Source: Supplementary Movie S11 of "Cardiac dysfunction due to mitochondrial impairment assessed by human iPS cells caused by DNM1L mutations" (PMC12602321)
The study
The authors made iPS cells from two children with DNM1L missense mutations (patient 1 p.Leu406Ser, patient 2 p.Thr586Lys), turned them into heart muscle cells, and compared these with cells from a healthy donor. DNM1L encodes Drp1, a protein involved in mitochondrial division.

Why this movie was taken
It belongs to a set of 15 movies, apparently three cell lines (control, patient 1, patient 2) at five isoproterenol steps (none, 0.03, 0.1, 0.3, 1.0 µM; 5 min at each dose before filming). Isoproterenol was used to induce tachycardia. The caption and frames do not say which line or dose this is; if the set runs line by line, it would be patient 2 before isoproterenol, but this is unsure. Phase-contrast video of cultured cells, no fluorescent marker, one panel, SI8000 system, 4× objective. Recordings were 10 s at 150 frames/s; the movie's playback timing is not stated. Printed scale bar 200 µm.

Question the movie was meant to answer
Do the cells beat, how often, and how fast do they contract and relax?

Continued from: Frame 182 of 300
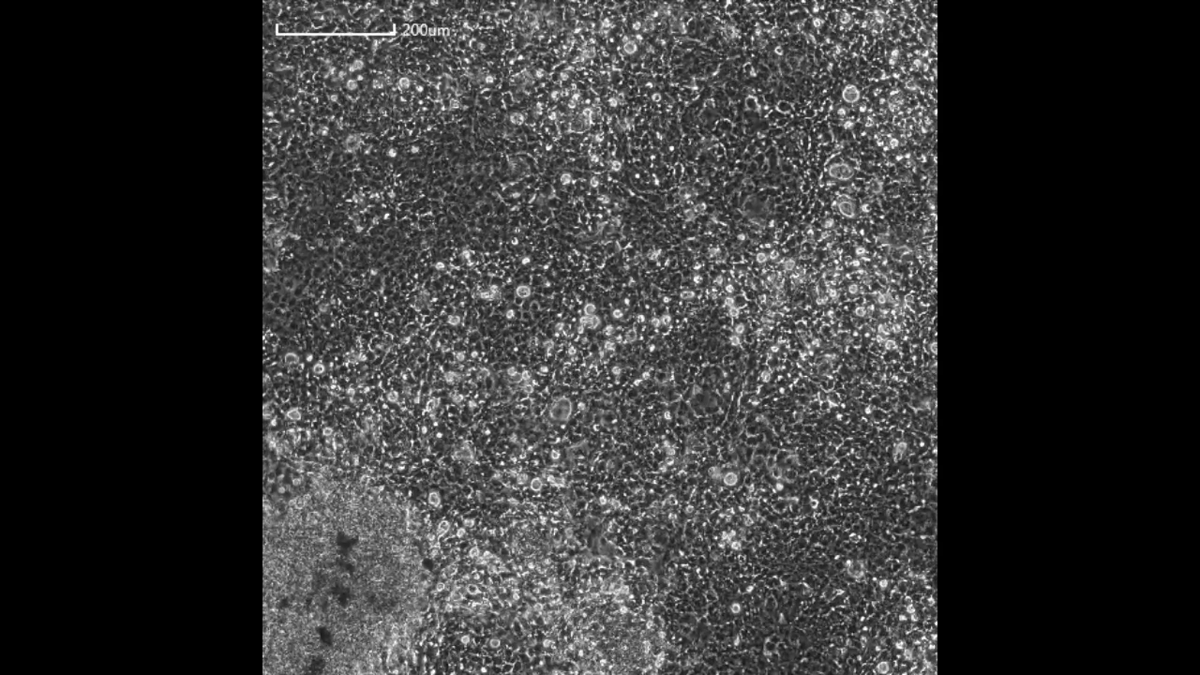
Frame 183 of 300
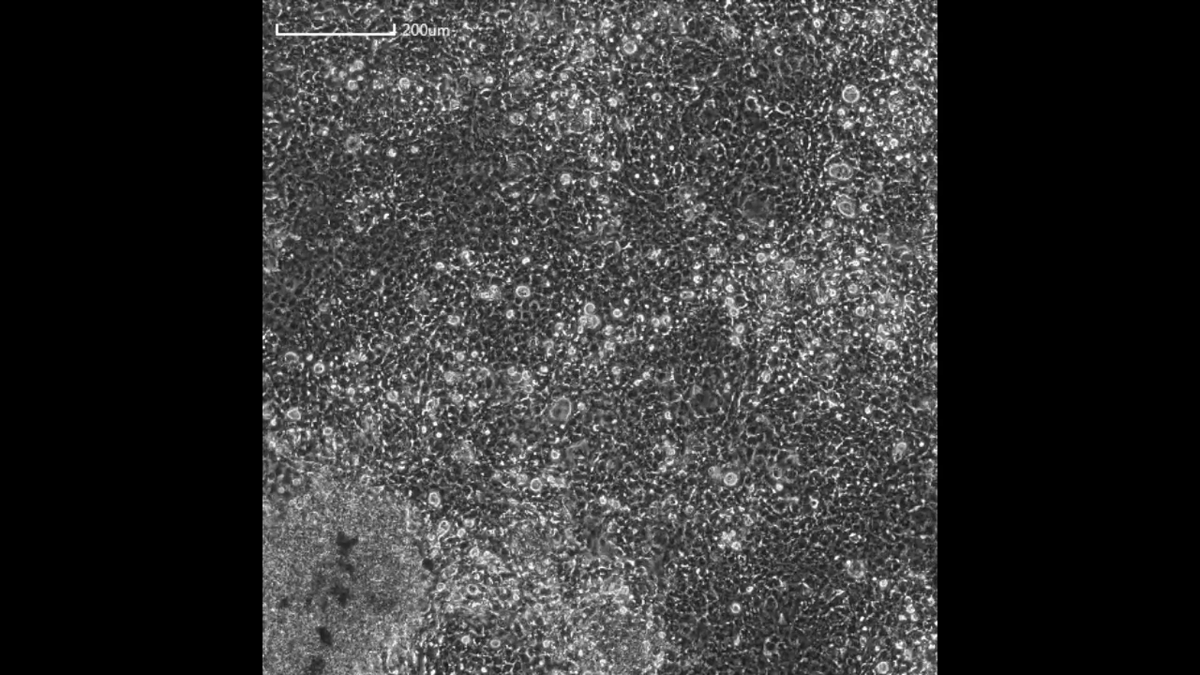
The sheet is contracting: this single-frame step is one of its fastest movements so far. Muscle far above the granular patch jumps to about 1 µm, in places nearly 2 µm, away from the middle of the field, and muscle in the corner diagonally opposite the patch moves inward. Tissue just above the patch lifts slightly. The gap at the patch's edge and the cells beside it have hardly moved outward yet, and the deeper gaps shift only about 0.5 µm. This repeats the quick first pull of the second beat, and confirms frame 182 as the onset of the third.

Calcium released from the sarcoplasmic reticulum is probably engaging sarcomeres abruptly, as the sharp start suggests. The muscle far above the patch leads the border by about one frame, roughly 0.03 s if the 300 frames span 10 s. Earlier activation there, quicker force development, or simply a more compliant neighbour could each explain that lead; a phase-contrast view shows the motion and not the excitation. Any Drp1 effect is unresolved.

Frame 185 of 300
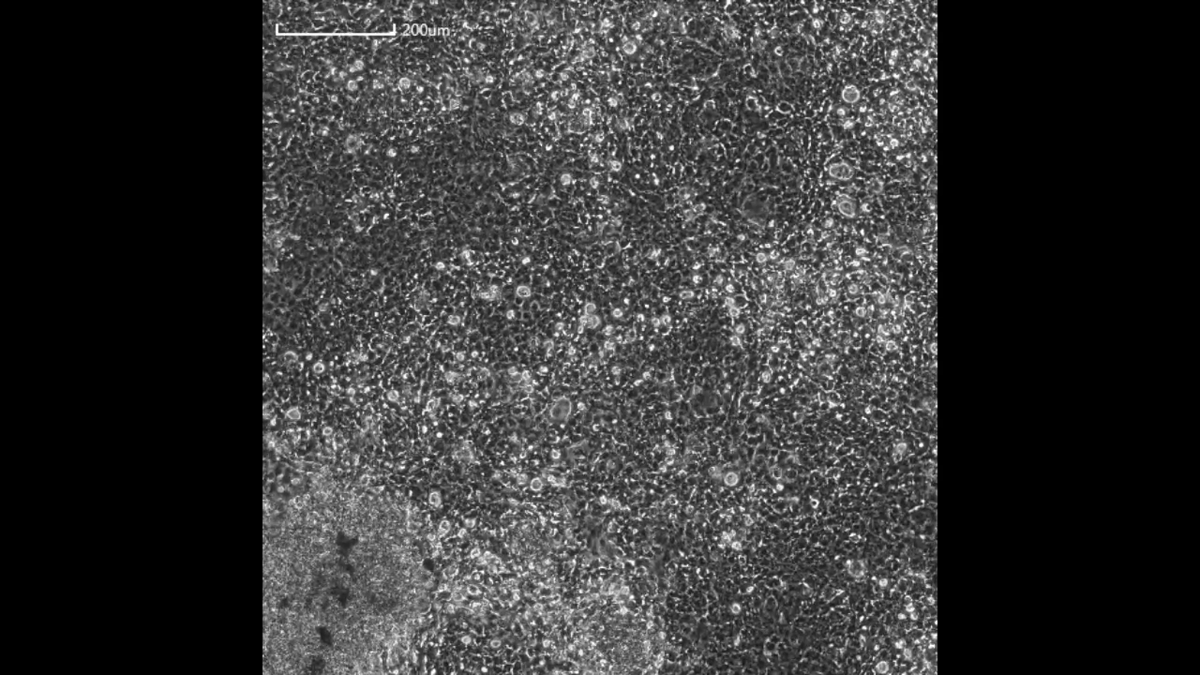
The sheet is well into its third beat, three frames after onset, and force is moving to the granular patch's border. The gap at the patch's edge shifts about 1–1.5 µm away from it, and the cells beside it slide along and away from the border. Cells above the patch have risen about 0.7 µm. Muscle far above the patch, which led the beat, is already turning back from its outward position, while the gaps deeper inside the patch stay within about 0.6 µm of rest. The sequence matches frames 84–87 closely, so the same muscle is probably pulling along the same mechanical paths while calcium remains bound to troponin.

The beat follows a pause of 100 frames against 56 before, yet it begins with the same order and similar size. A longer diastole could let the sarcoplasmic reticulum refill and the channels recover further, but no clearly stronger first pull is visible. The irregularity therefore seems to lie in when the sheet is triggered rather than in how it contracts. Recoil has not been seen, and nothing here bears on Drp1.

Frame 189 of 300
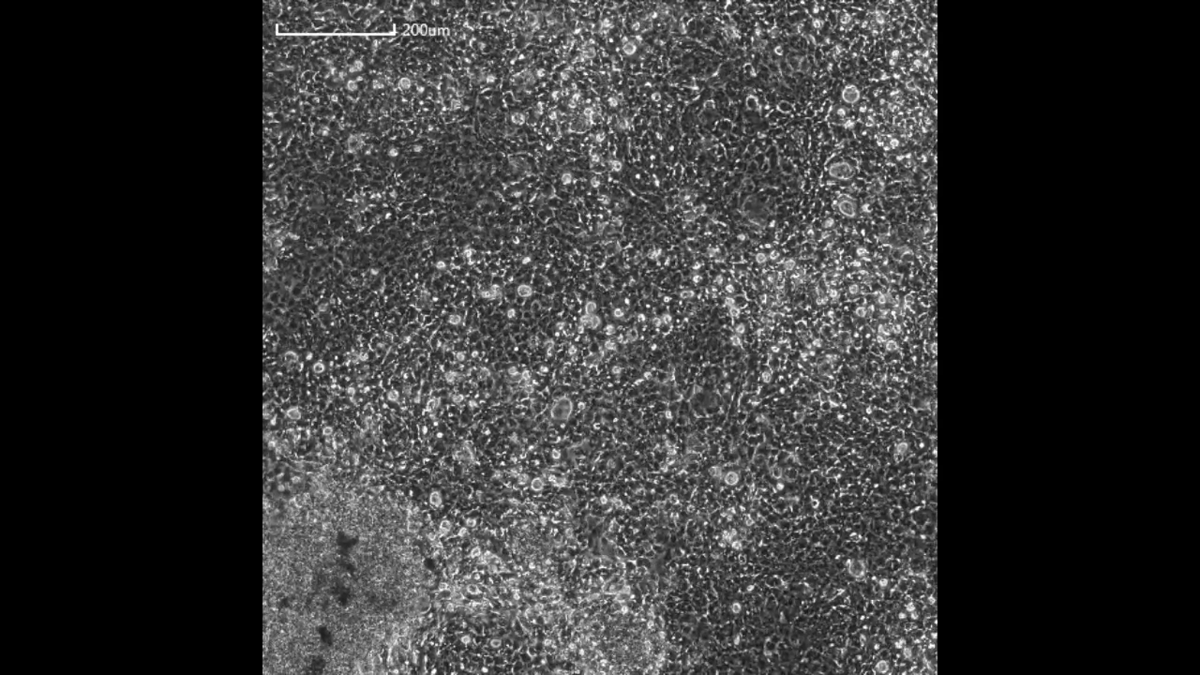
The sheet reaches the peak of its third beat at about frame 189. The gap at the granular patch's edge moves out another 1 µm and now lies about 2 µm from rest, while the deeper gaps shift by less than 1 µm. Muscle far above the patch swings roughly 2–4 µm, from its early outward position through rest to well toward the middle of the field, mostly between frames 187 and 189. Muscle on the far side of the field moves the same sideways way by about 1 µm, and other regions by less, so this is strain within the sheet, not drift.

The swing comes seven frames after onset, as it did at frame 89, which suggests a stable pattern of activation and mechanical coupling. Calcium is probably still bound to troponin, and cycling cross-bridges keep pulling on cell–cell junctions. The distant muscle's two opposite moves fit a changing balance of force, with later or longer-lasting contraction in its neighbours overtaking its own early pull. General recoil has not begun, so relaxation cannot be judged.

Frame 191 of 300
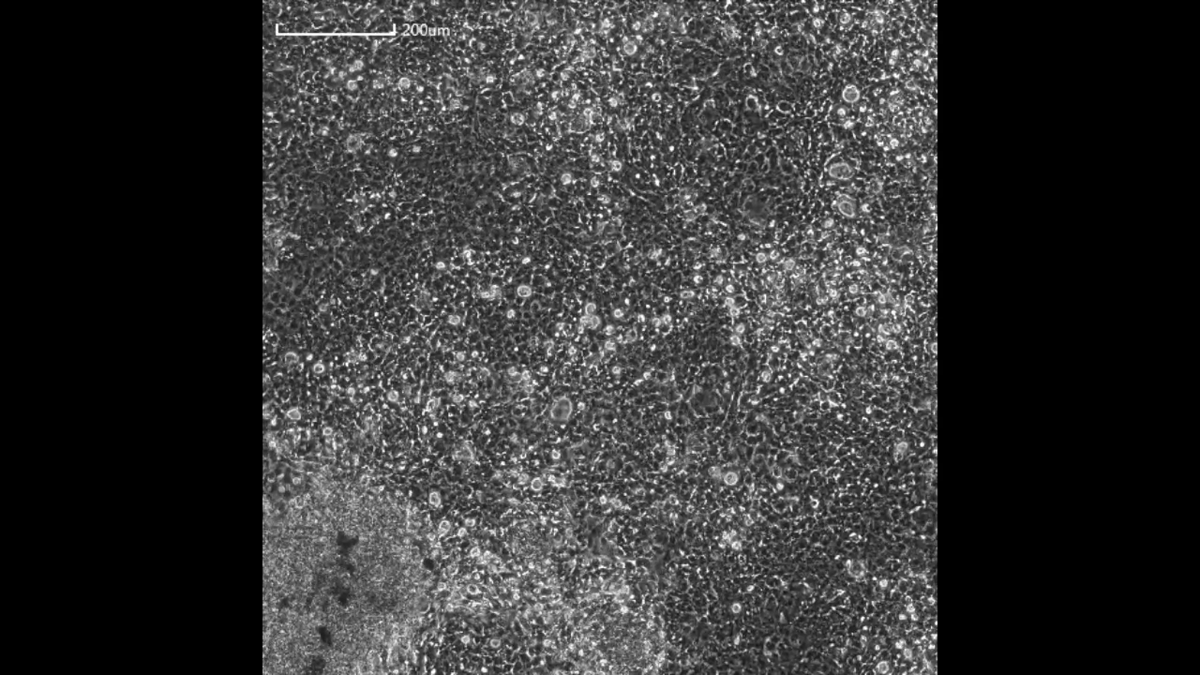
The sheet is passing from contraction into relaxation. The gap at the granular patch's edge and the cells beside it move back toward the patch, the gap by about 1.5 µm, mostly between frames 190 and 191. Muscle far above the patch eases away from the middle of the field by about 1 µm, in step with the border. The deeper gaps stay put, and average displacement across the sheet falls by about half from its peak, so recoil is general.

Calcium is probably being cleared by SERCA and the sodium-calcium exchanger, letting cross-bridges detach while stretched junctions and matrix pull the cells back. The peak came seven frames after onset and half the displacement was lost by nine, just as in the second beat. The pattern of movement across the sheet is also almost the same in both beats. The twitch therefore keeps its time course despite the longer diastole before it, so rate and twitch shape seem separately set here. Relaxation is not yet complete, and without a control this cannot reveal a Drp1 effect.

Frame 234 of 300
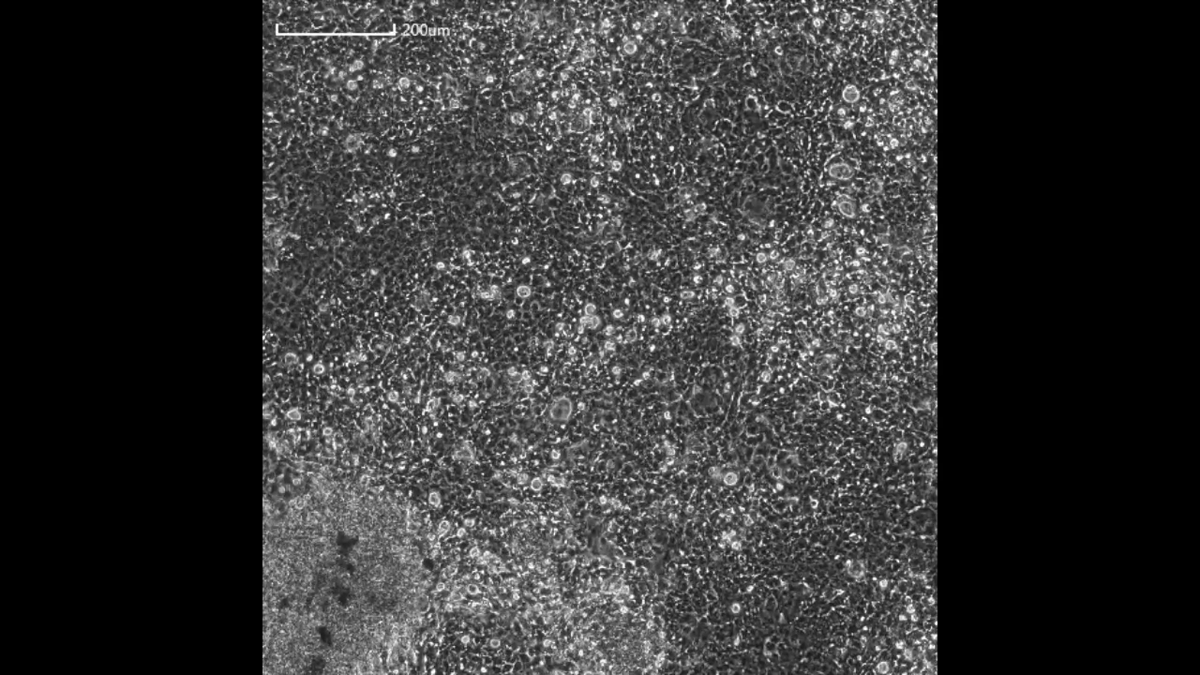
The sheet has finished relaxing from its third beat and is back in diastole. The gap at the granular patch's edge settles the last 0.5 µm toward the patch after frame 191, and muscle farther above the patch about the same, with most of it done by frame 193. From about frame 202 to 234 nothing moves in a coordinated way, and the cells lie within about 0.4 µm of where they rested before the beat. Most cross-bridges have probably detached as SERCA and the sodium-calcium exchanger cleared calcium, and the tiny creep between 193 and 201 suggests little lingering tension, as after the second beat.

By frame 234, 52 frames have passed since the onset at 182. No twitch is hidden among them after the third beat's recoil. A return to the first, 56-frame spacing would bring the next beat within a few frames; a repeat of the 100-frame pause would bring it near 282. When the next contraction begins should separate these readings. Complete-looking relaxation leaves subtler Drp1-related calcium or energy defects untested.

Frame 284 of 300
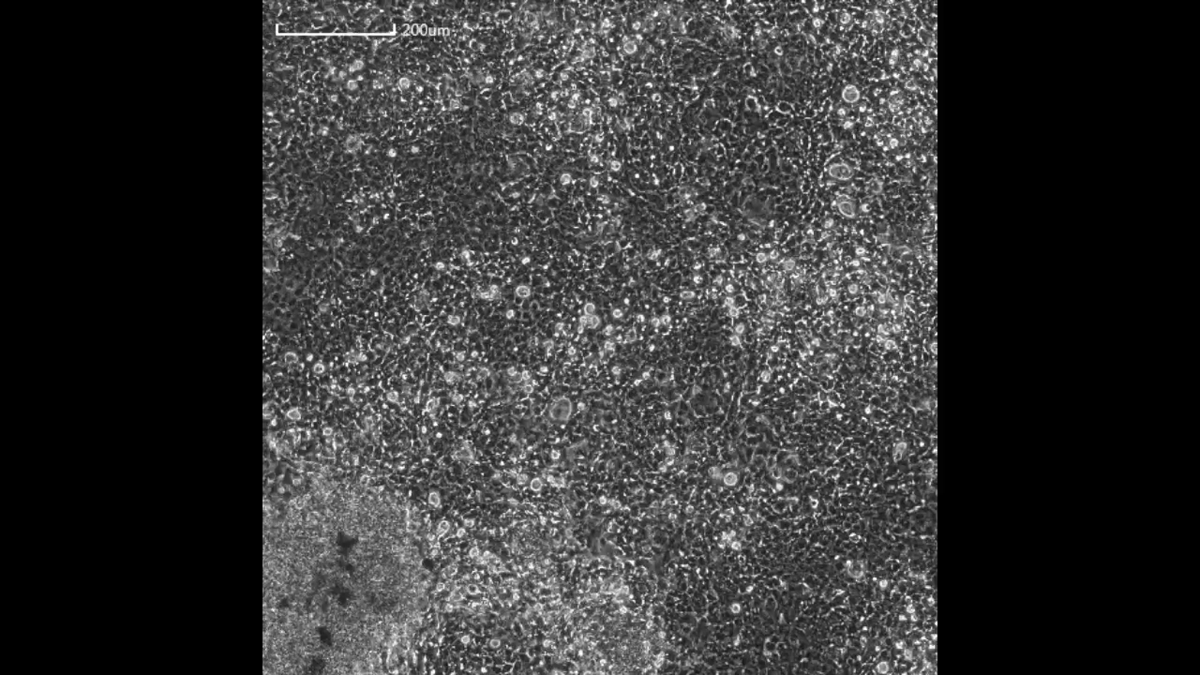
The sheet rests through frame 283, and a fourth beat begins at frame 284. Until then cells near the granular patch and far from it keep within about 0.5 µm of the resting positions they held after the second beat. At 284 muscle far above the patch moves about 0.7 µm, in places up to 1.7 µm, away from the middle of the field, while the gap at the patch's edge and the deeper gaps barely shift. This is the same first move that opened the second and third beats, so calcium is probably engaging the sarcomeres in the same leading muscle.

The pause before it is 102 frames, almost equal to the 100 before, with no contraction near frame 238, where the first spacing would have placed one. The sheet has gone from one interval of 56 frames to two of about 100. If 300 frames span 10 s, the current rate is about 18 beats per minute. A slow pacemaker, or one whose impulses reach this field only some of the time, would both fit; neither isoproterenol nor Drp1 can be judged from it.

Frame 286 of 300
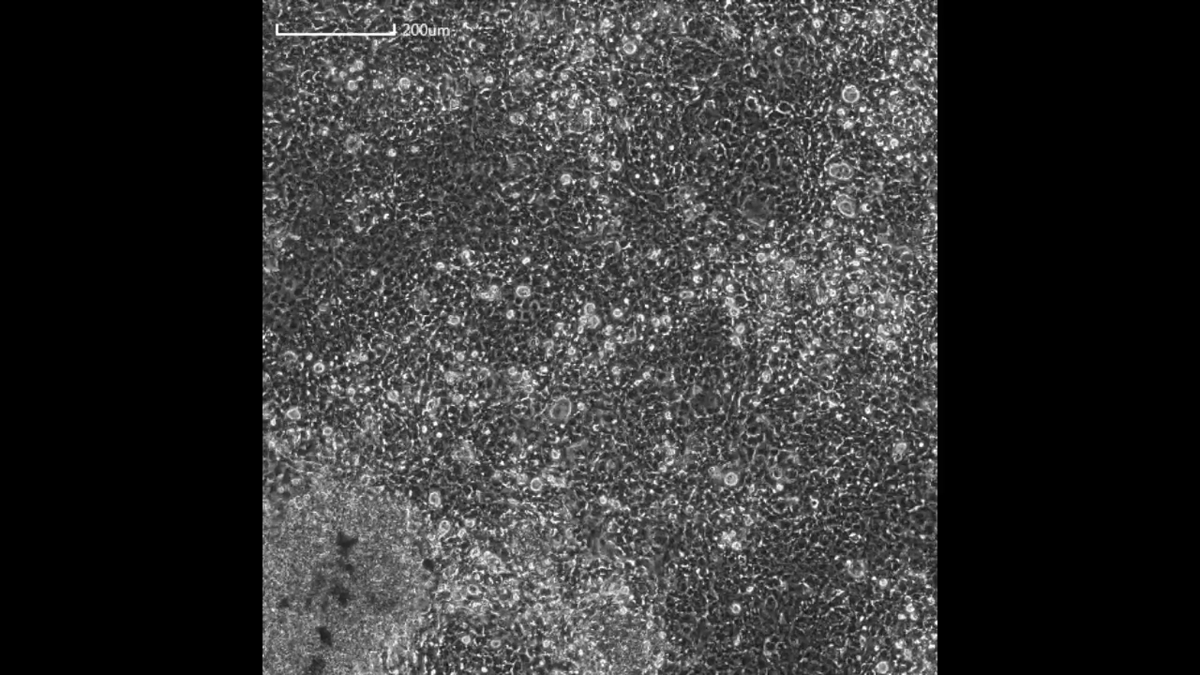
The sheet is contracting in its fourth beat, now two frames from onset. Muscle far above the granular patch reached its furthest outward position, about 1 µm, at frame 285 and is already turning back by 286. Muscle in the corner diagonally opposite the patch is drawn about 1.3 µm inward. The gap at the patch's edge has begun to move, by about 1 µm, along and away from the border, and the cells beside it with it. The gaps deeper inside the patch shift only about 0.6 µm. Force is thus passing from the leading muscle to the border in the order seen at frames 183–185, probably as calcium binds troponin and cross-bridge cycling spreads the load through junctions.

The early pull is as large as in the two beats before it. Whatever sets the long pauses does not visibly weaken or disorganise contraction, which points to the trigger, or to conduction into this field, as the variable step. Nothing in this identifies a Drp1 effect.

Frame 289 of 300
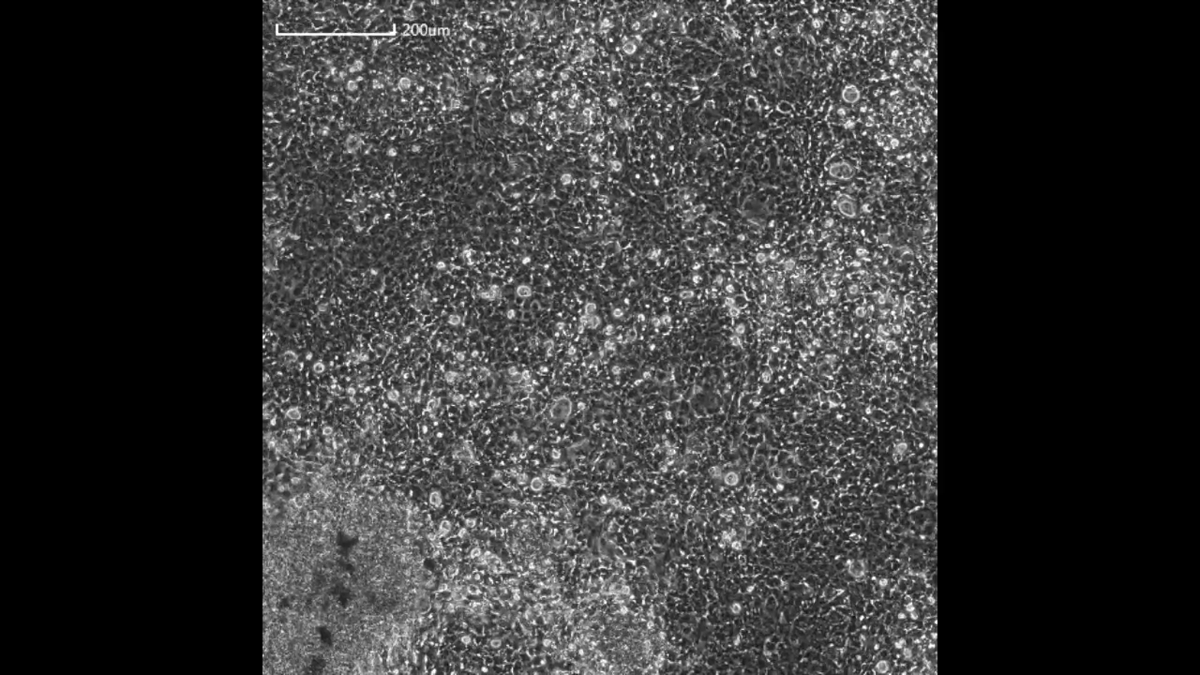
The sheet is contracting further and nearing the peak of its fourth beat. The gap at the granular patch's edge moves another 1–1.5 µm outward and lies about 2 µm from rest by frame 289, while the deeper gaps stay within about 0.5 µm. Muscle far above the patch has reversed: from 0.7 µm outward at frame 286 it has crossed its resting position and now sits about 0.5 µm toward the middle of the field. Muscle in the middle of the field follows by a similar amount, away from the patch.

Cycling cross-bridges are probably still shortening the sarcomeres, with enough force reaching the patch's border through junctions and matrix to drag it along. At five frames from onset the sheet stands where it stood at frame 187 in the third beat, so the twitch builds at the same pace. The distant muscle's reversal while the border is still gaining again argues that it is being pulled by neighbours rather than relaxing. General recoil is still unseen, and any Drp1 effect remains unresolved.

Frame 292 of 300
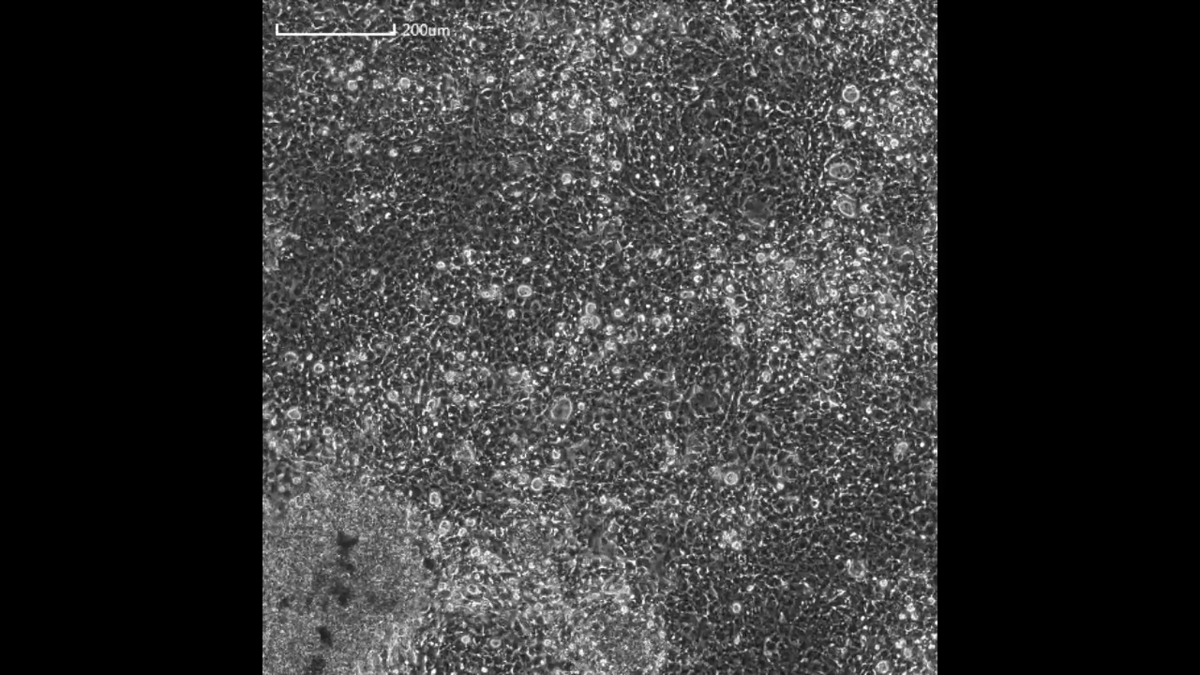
The sheet passes its peak and begins to relax in the fourth beat. Muscle far above the granular patch swings another 1–2 µm toward the middle of the field, furthest at frame 291, seven frames after onset, and has eased slightly by 292. The gap at the patch's edge was furthest out at about 290, and by 292 has come back roughly 1 µm toward the patch, about half its excursion, while the deeper gaps stay still. Mid-field cells peak at about 1–1.5 µm.

Calcium is probably falling and cross-bridges detaching, so stretched junctions and matrix pull the cells back. The border turns about one frame before the distant muscle, a difference too small to call a separate wave of relaxation at this sampling. Peak time, size and spatial pattern repeat those of the third beat, so each trigger, whenever it comes, seems to recruit the same muscle in the same way. Full relaxation is not yet seen, and nothing here isolates a Drp1 effect.

